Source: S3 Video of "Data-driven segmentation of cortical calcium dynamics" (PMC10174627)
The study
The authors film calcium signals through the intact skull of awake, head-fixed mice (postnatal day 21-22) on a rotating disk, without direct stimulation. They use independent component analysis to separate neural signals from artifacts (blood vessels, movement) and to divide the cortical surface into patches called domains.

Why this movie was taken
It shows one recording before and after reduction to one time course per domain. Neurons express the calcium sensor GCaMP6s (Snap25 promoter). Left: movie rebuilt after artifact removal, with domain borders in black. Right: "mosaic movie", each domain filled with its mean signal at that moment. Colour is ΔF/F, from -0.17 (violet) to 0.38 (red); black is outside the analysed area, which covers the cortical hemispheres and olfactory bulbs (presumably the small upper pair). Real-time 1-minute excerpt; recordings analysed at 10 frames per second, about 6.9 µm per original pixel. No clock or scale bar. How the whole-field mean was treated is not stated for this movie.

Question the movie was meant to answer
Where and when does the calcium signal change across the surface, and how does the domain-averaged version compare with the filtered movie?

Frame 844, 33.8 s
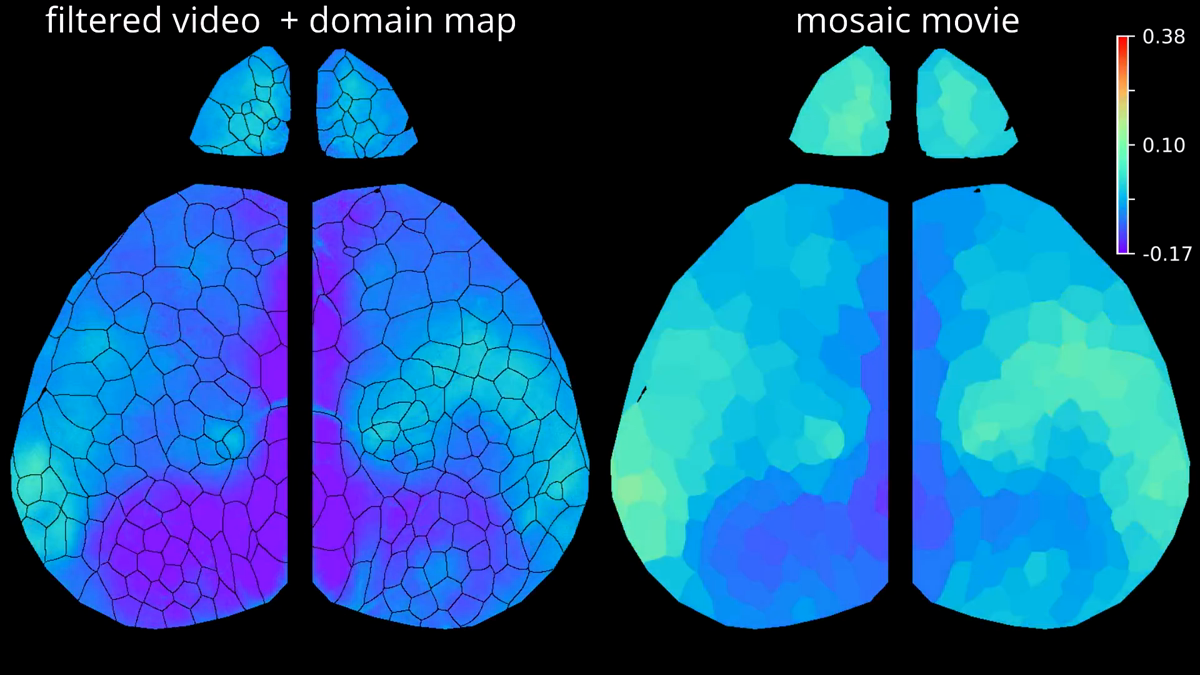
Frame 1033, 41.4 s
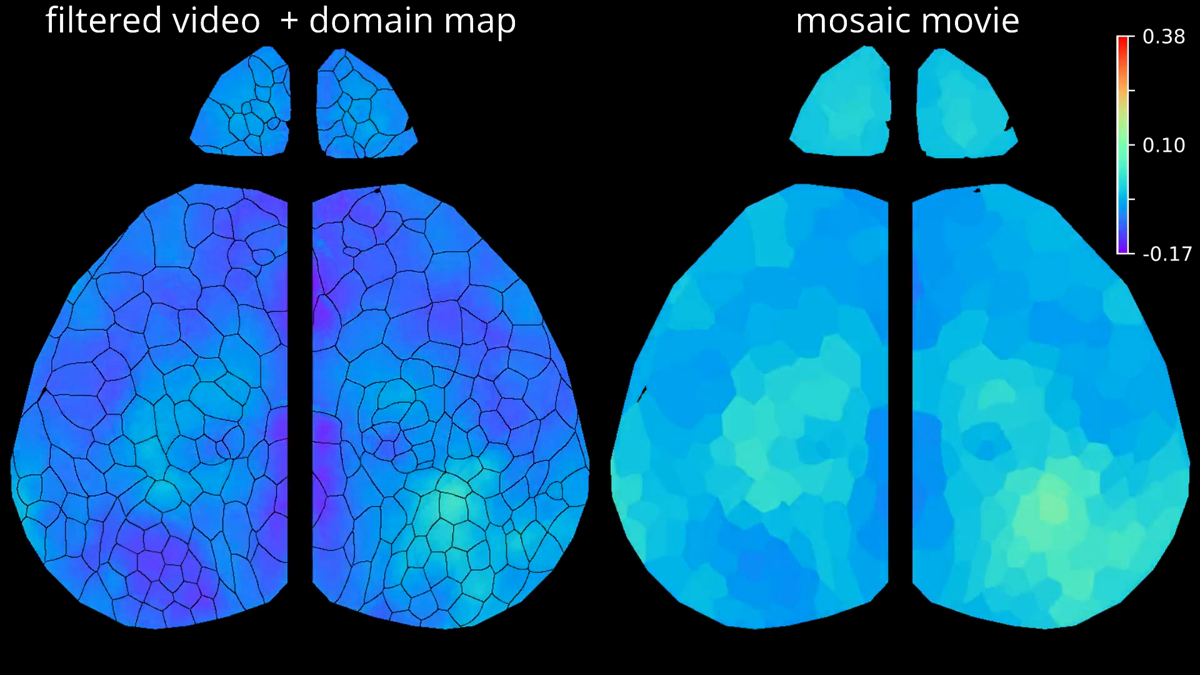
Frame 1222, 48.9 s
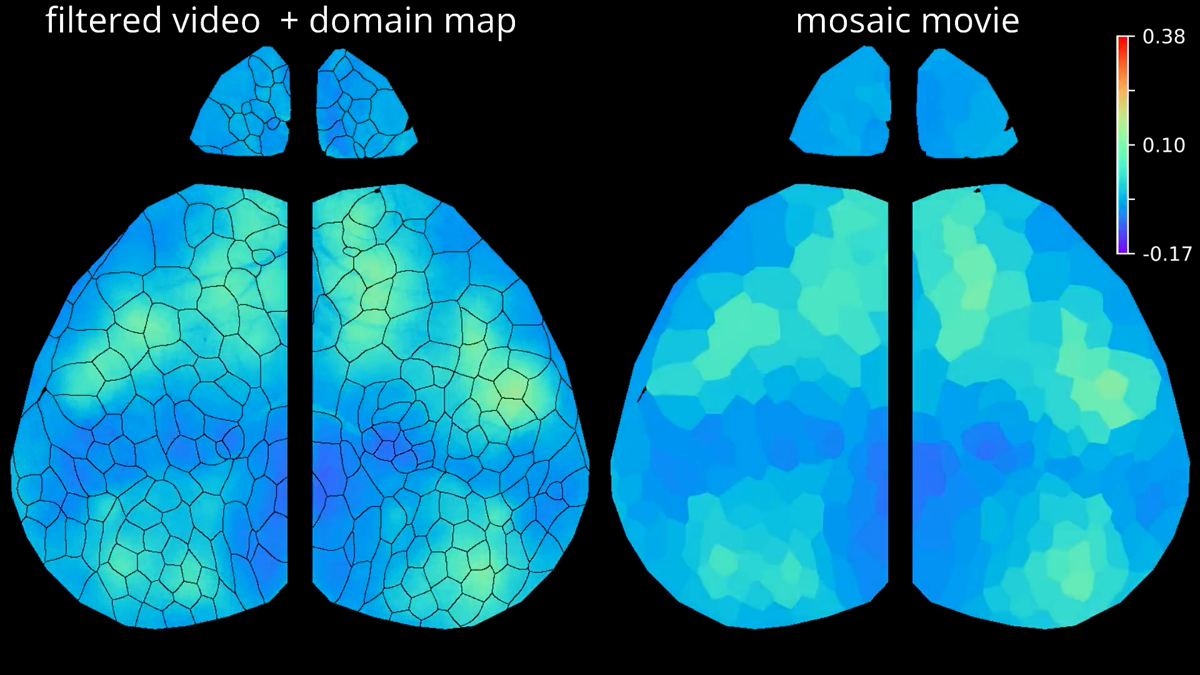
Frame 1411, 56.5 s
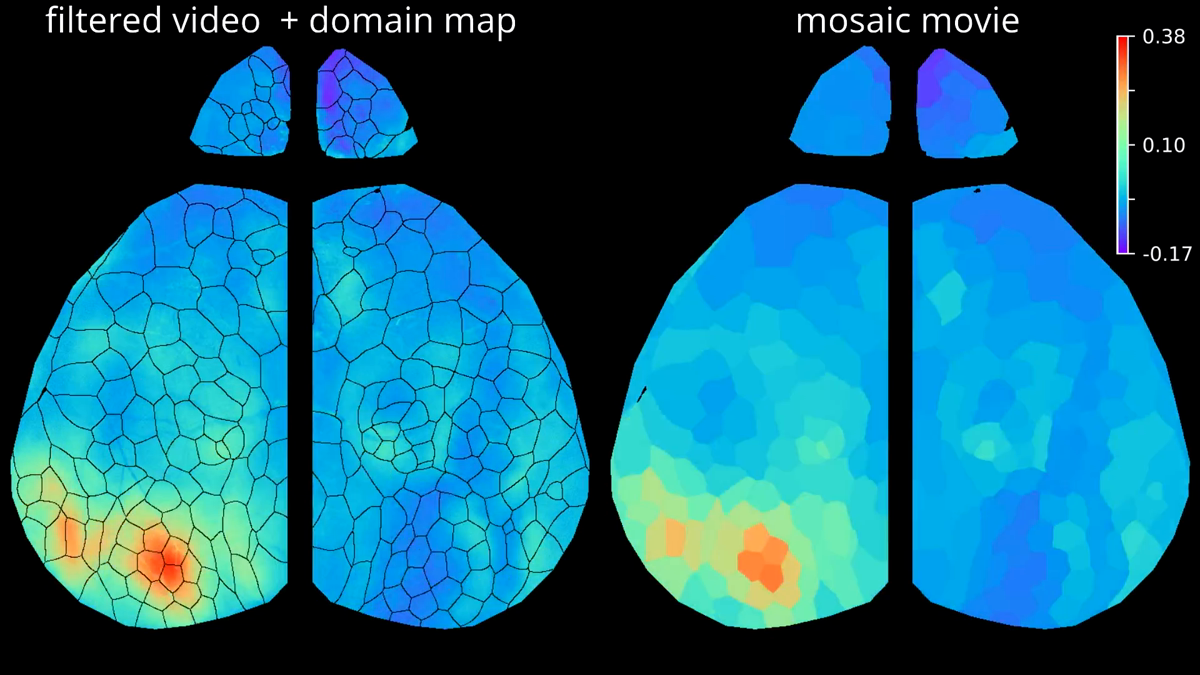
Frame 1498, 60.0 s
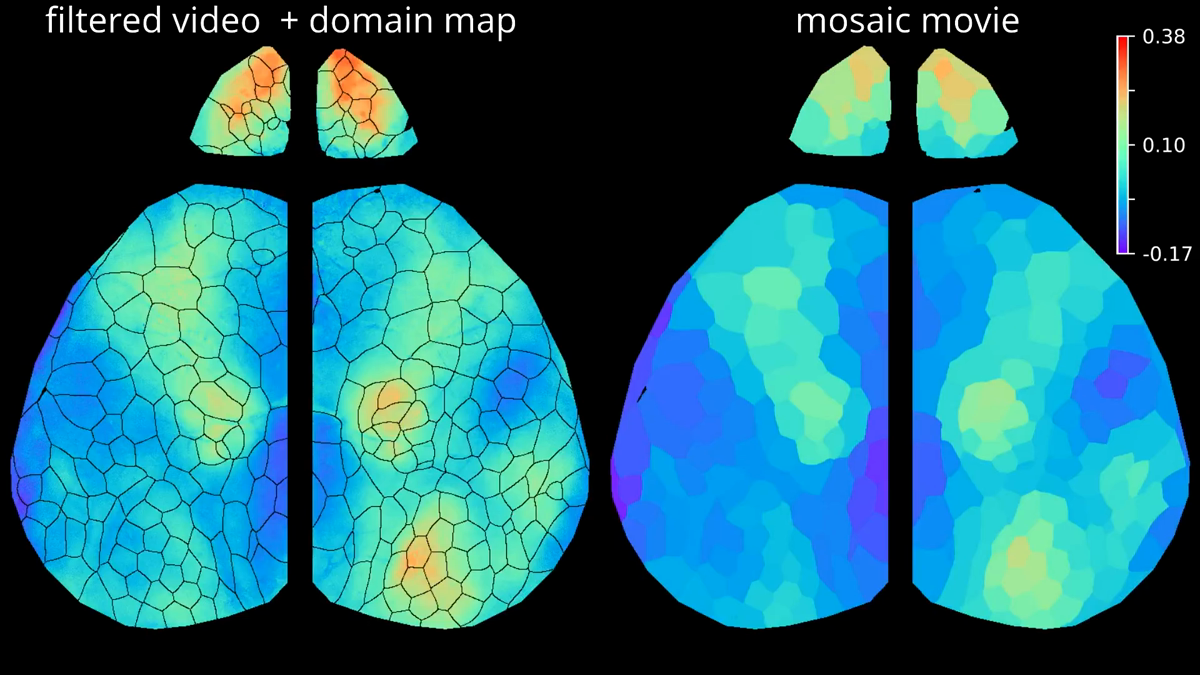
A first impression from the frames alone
Both olfactory bulbs switch on with paired limb-like foci straight after the deepest whole-field fall. Seen: the whole field sinks from 59.5 to 59.9 s. At 60.0 s both bulbs then show their strongest signal of the minute, with foci near 0.3 dF/F, alongside mirrored central foci and one visual area, while the midline retrosplenial strip is low. The mosaic, whose mean is nearly constant, keeps the bulb and central foci, so this is more than a returning whole-field mean. Known: sniffing drives the bulbs, and mice often sniff when they start to move or become aroused. Inference: this may be the onset of a coordinated sniff and movement, preceded by a shared drop. The weaker event at 41.4-42.8 s has a similar order: whole-field low, then central and midline cortex, then bulbs. Against this, the change occurs within one sample and the movie ends, so residual motion or a filtering edge effect is a serious alternative.

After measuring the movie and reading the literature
Last-moment bulb flash: movement or artefact, undecided
In the movie's last tenth of a second both olfactory bulbs, two limb-like patches and one visual patch light up: the cortical part resembles a movement-related pattern the paper already plots, the bulb part may be real or a movement artefact, and the whole-brain dip just before it is probably deepened by a filter that uses future samples.

The observation is real but is one event ending in one sample. Both bulbs jump from about -0.02 to +0.12 dF/F in the mosaic, the largest bulb step of the movie, with paired central foci, one posterior focus and a low midline strip. The left panel has just reached its deepest value, -0.144 or lower. No behaviour, respiration, original mean or later frames accompany it, so every cause below is inferred.

The cortical part looks like a movement pattern. In S1 and S2, which show large original-mean rises with paired central and posterior foci, likeness to the final frame follows the original mean (r 0.69, 0.65). Among 500 S3 frames used as templates the final one ranks 1st and 5th, while the frame before it gives negative values. The paper's Fig 10 links somatosensory core and V1 to treadmill motion. Two points disagree: spatial matches are moderate, and the paper has retrosplenial cortex rising.

The bulbs are less clear. Fig 10 and the response letter link them to locomotion, and a central seed in S13 carries weakly positive bulbs. But bulbs rose relative to cortex after only 1 of 9 steep whole-field rises in S1 and S2, and fell after 5. S13's apparent movement-artifact seed still correlates with both bulbs after filtering, and S9 shows movement-related components there in GFP controls. Even filling of both bulbs argues against a vessel edge alone. I leave neural and artefact readings about level.

The fall is partly a processing matter. The global mean is filtered by rebuilding a wavelet decomposition. In S1 my version predicts the filtered mean (r 0.975), and future samples raise held-out R2 from about 0.45 to 0.92. The filtered mean dips before 8 of 8 steep S1 rises; yet the original also dips before 5, and the filtered dip is deeper in only 5. S2's single rise shows a negligible dip, and its filter fit is weaker. The small S3 rebound fits only if the last sample is mid-rise. Undershoot is likely, not shown, and a true decline may add to it.

The proposed order does not generalise: in none of the other nine deepest S3 troughs do bulbs climb further within 0.6 s, and the 41-42 s event includes a bulb fall first.

What remains is a single uninterpretable bulb jump on a familiar cortical pattern, and a caution: dips before events in mean-filtered movies need checking against the unfiltered mean.

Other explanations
A. Movement or vascular artefact left in the bulbs (about 45% as a main part of the bulb jump). For: one-step jump, largest of the movie; in S13 the example artifact seed whose truncated label appears to read 'Move.' correlates positively with both bulbs even in filtered data; S14 shows strong removed signal at the medial edge of the right bulb; S9 shows movement-related artefact components near the bulbs in a GFP control; the authors find bulb artefacts hard to separate; S1 artefact bulb contrast follows the original mean, r 0.57. Against: both bulbs fill, medial 0.168/0.164 and rest 0.166/0.167; no obvious vessel shift in the crop, though displacement was not measured.
B. Genuine cortex-wide silence that triggers the bulbs (about 10%). For: deepest of 40 dips; a real dip precedes 5 of 8 S1 rises. Against: in 0 of the other 9 deepest troughs do mosaic bulbs exceed their trough value within 0.6 s; bulbs run opposite to the filtered mean (r -0.68). The mosaic cannot test this, because it carries almost no global mean.
C. Sniff without movement (about 15%). For: S2 bulbs rise at 26.8 s without a whole-field rise. Against: limb-like foci coincide here. No respiration record.
D. Splice or end-of-file edge (about 5%). Cortical step within the usual range; recordings last 10 min, so the excerpt end need not be a filter edge. Against this dismissal: the pattern correlation between the last two frames is the lowest of the movie.

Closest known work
Nearest opened: PMC10174627 (source). Same bulb, core and V1 association with locomotion; differs in using whole-recording correlations, not onset order.
PMC10120783 (opened, selected passages): widespread cortical activation at spontaneous locomotion start, ramping before onset, only marginal pre-start decreases. No trough like this one, and no bulb passage was returned.
Left as new: only the same-sample bulb and limb-cortex onset, seen once and not established.
Search abstract or opening only, not opened: PMC9298976 (sniffing and motor-cortex gamma before locomotion, stimulated), PMC3610170 (awake bulb signals predicted by sniff timing), PMC3391960 (filter artefacts in electrophysiology).

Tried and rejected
- Bulb rise as a sequel to whole-field troughs: 0 of the other 9 deepest S3 troughs by the 0.6 s test.
- Bulb rise as the usual companion of whole-field rises: 1 of 9; bulb-minus-cortex contrast against original mean r -0.16 (S1), -0.51 (S2).
- My earlier wording that the dip is mainly filter-made, at 80%: narrowed, because the original mean also dips before 5 of 8 S1 rises.
- Single-frame spatial match as proof: rejected, the control template does as well; the relation with the original mean separates them.
- First colour-bar search failed, corrected.
- Larger steps every 15 frames were set aside as sampling of 10 samples/s shown at 25 frames/s (inference).
- Not measured: image displacement.

